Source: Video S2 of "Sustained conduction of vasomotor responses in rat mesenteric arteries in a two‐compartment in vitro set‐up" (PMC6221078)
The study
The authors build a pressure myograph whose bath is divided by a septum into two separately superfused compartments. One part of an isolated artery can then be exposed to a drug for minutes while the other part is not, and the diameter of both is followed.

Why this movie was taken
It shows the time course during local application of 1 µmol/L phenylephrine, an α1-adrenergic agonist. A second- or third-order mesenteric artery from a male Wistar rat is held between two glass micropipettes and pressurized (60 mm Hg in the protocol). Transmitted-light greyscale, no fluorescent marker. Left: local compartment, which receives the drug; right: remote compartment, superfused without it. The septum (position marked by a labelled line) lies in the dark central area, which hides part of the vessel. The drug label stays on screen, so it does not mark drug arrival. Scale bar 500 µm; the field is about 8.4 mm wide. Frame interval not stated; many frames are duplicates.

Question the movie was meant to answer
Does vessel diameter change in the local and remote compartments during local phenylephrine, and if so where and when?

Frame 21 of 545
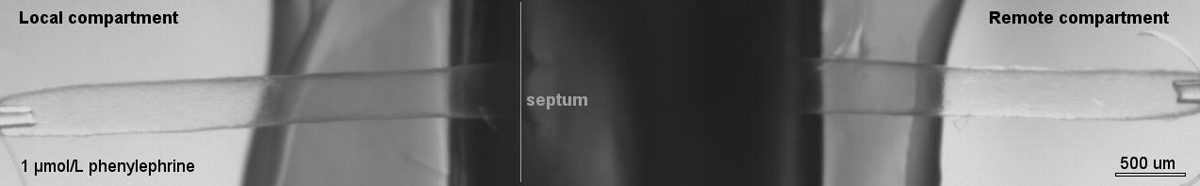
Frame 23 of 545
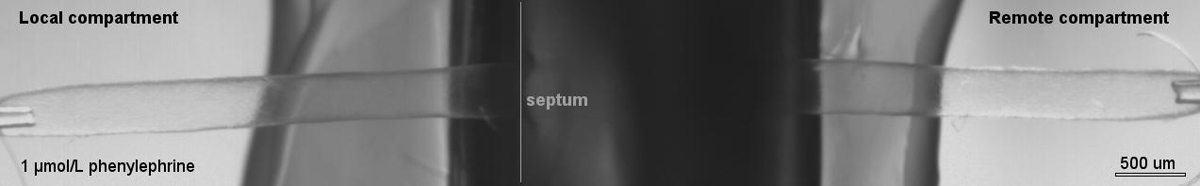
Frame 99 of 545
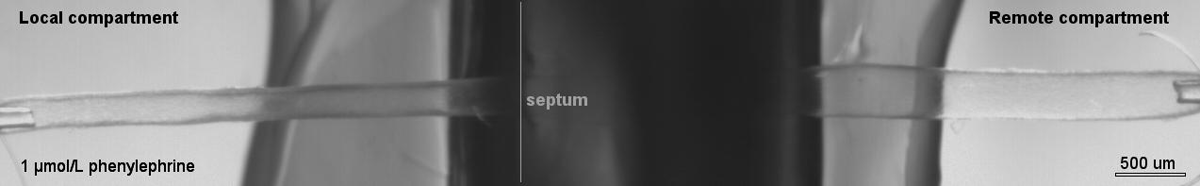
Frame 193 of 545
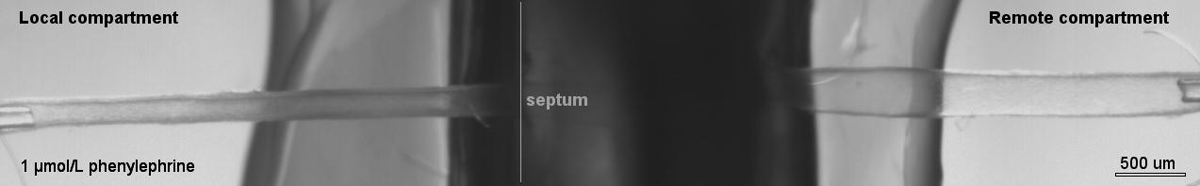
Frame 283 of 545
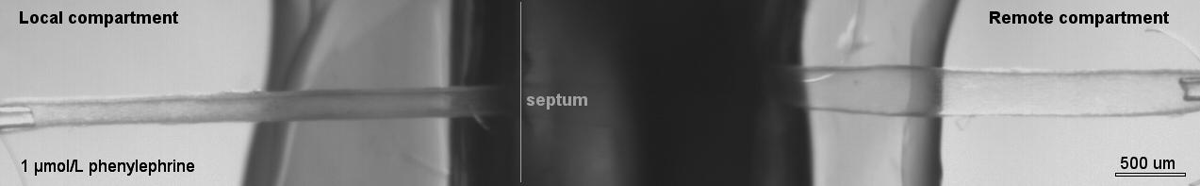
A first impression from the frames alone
Two large remote contractions partly reverse while the local segment stays constricted. The outer remote wall narrows by a quarter or more near frames 140 and 207, nearly in unison over about 1.5 mm, and partly reopens each time. The local wall shows no matching swing. Steady local drive with passive spread would predict a steady remote response, so the remote muscle must either receive a fluctuating stimulus or generate its own events. One possibility is that weak activation puts coupled muscle into a range where it produces irregular vasomotion, whereas saturating local activation suppresses oscillation. That is a guess.

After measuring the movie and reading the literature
Two brief remote artery contractions, cause unresolved
In the one rat artery filmed while half of it was exposed to a constricting drug, the far end of the untreated half narrowed and partly reopened twice before settling; the movement is real and already plotted without comment in the paper, but its cause cannot be told from the movies.

First, the limits. This is one artery and one movie. No other supplied movie applies phenylephrine locally alone, and no blocker, bath log or repeat exists, so recurrence and cause are untested.

What is seen is clear. Phenylephrine tightens the local half from about frame 40, and it stays tight. The outer part of the remote half narrows by 25% at frame 138, reopens to -12% at 158, narrows by 29% at 207, and settles at -11 to -15%. Both walls take part, a second edge definition agrees, and noise is about 0.15 px. The first reopening is simultaneous within a frame over more than 1 mm; in trough 2 the pipette end leads slightly. No swing appears at any of seven local positions. The Fig S2 time bar puts the troughs about 43 s apart.

The remote seal zone lies nearer the drug yet does not join in: x=840 narrows slowly, and x=880 narrows while the outer wall reopens. That excludes luminal pressure, and makes passive spread inadequate as the only drive. In s008 the corresponding zone constricts fully to phenylephrine, so it is not simply unable to contract.

I first favoured a disturbed remote bath. Remote jitter and the dark border do change between frames 100 and 210, and again just before a third narrowing near 520. A direct test weakened this. Over 48 windows, background shift did not predict diameter change (r=0.02). The largest shift, at the start, was not followed by constriction. The K+ movie shows large optical changes beside a still remote wall, though that wall had no tone. I now give the bath about 30%.

A conducted, active transient gets about 40%. It follows local onset, and local acetylcholine in s008 gives an outer remote transient whose onset is later with distance. Against it, the main movie lacks any such delay and the intervening zone is spared.

Self-generated vasomotion gets about 20%. Both vasomotion movies show regular, 4-9% swings shared by both compartments, lasting seconds, and published phenylephrine vasomotion is faster. The one uniform-phenylephrine record passes the same diameters without swings, but does not dwell there.

The paper already plots both swings in Fig S2, trace C, beside trace B without them, and does not comment. Its main figures report 5-minute values. The finding is a real but unremarked feature of a published trace, of modest interest. Repeating it with dye in the local solution, logged remote flow, level and temperature, and gap-junction and L-type block would decide the cause.

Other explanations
1. Remote-bath disturbance (level, flow, temperature, a plume of drug), ~30%; lowered after a direct test.
For: remote jitter peaks (~0.95 px) near frame 165 and falls by 210 while local stays 0.1-0.2 px; the dark border retracts over ~172-210 and trough 2 reverses as that ends; near frame 504-510 the field shifts again and the third narrowing starts ~10-15 frames later.
Against: across 48 windows, size of background shift and of later diameter change are uncorrelated (r=0.02); the largest shift (-51 grey levels, frames 0-30) is followed by +3.6%, not constriction; contraction 1 starts when background has moved only ~2-4 levels; the reopening at 145-158 has no landmark; in the K+ movie background swings from ~72 to ~114 with the remote wall steady to 0.4% (p2p), though without tone. In s008, bath phenylephrine contracts the seal zone first (onset 39-47 vs 61-65), the reverse of here, so uniform spill does not fit. I measured optics only.
2. Self-generated irregular vasomotion at partial activation (first reader's guess), ~20%.
For: near-unison contraction over >1 mm; vasomotion to phenylephrine is known in these arteries.
Against: two irregular events ~43 s apart (~0.023 Hz) versus 0.05-0.2 Hz published; in 2 of 2 vasomotion movies swings are regular, 4-9%, shared across the septum (r=0.88) with periods of ~45 and ~31 frames (Fig 2D bar gives ~6 s); 1 of 1 uniform-phenylephrine record passes the same diameters without swings, though it does not hold there.
3. Luminal pressure change, <3%: the lumen is shared, and x=880 and x=1100 move oppositely.
4. Optical or tracking artefact, ~2%: two edge definitions agree. The pipette magnification control failed.
The rest is unassigned.

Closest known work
Nearest: PMC6221078 (source, opened): same vessel and record, plots both swings in Fig S2C, does not discuss them. What remains over it is a description: two troughs, their size and timing, and sparing of the nearer zone, in one artery.
PMC7418934 (passages opened): rat mesenteric arteries, micromolar phenylephrine, L-type-dependent vasomotion, chaotic when NO synthesis is blocked. Same: vessel, agonist, oscillating tone. Differs: bath-wide drug, faster, no remote compartment.
PMC6169741 (passages opened): ~3 mm rat mesenteric arteries, propagating and spontaneous Ca2+ waves with phasic constriction. Same: contraction spreading over millimetres. Differs: needs TEA plus Bay K 8644; travelling waves at ~2.6 mm/s.
PMC4074893 (passages opened): review of myoendothelial feedback; spread of smooth-muscle agonist constriction is limited. Differs: no double remote event in the passages read.
PMC10956675 (passages opened): chaotic vasomotion to phenylephrine when NO synthase is inhibited; not remote.

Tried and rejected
- My own first reading, bath disturbance as leading cause: demoted. Background shift does not predict diameter change (r=0.02, 48 windows), the largest shift gave no constriction, and K+ bath optics vary widely with a still wall.
- Longer-interval correlations of diameter with seal background change sign: -0.53 (85-240), +0.93 (240-500), +0.66 (490-545); slow trends, weak either way.
- Tracking noise: rejected (0.15 px against 12-14 px).
- Luminal pressure: rejected (x=880 and x=1100 move oppositely, 138-158).
- Local wall swing as driver: rejected.
- Simple decay with distance: rejected for the transients.
- Seal zone unable to contract: rejected in s008, a preparation that looks the same (inferred). It may still behave differently in this run.
- Pump-frequency change: undecidable, broadband jitter and aliasing.
- Pipette size as magnification control: failed, unreliable fits.
- "Many frames are duplicates" (background): all 545 decoded frames differ by my threshold, but compression noise could hide duplicates; timing uses the Fig S2 bar.

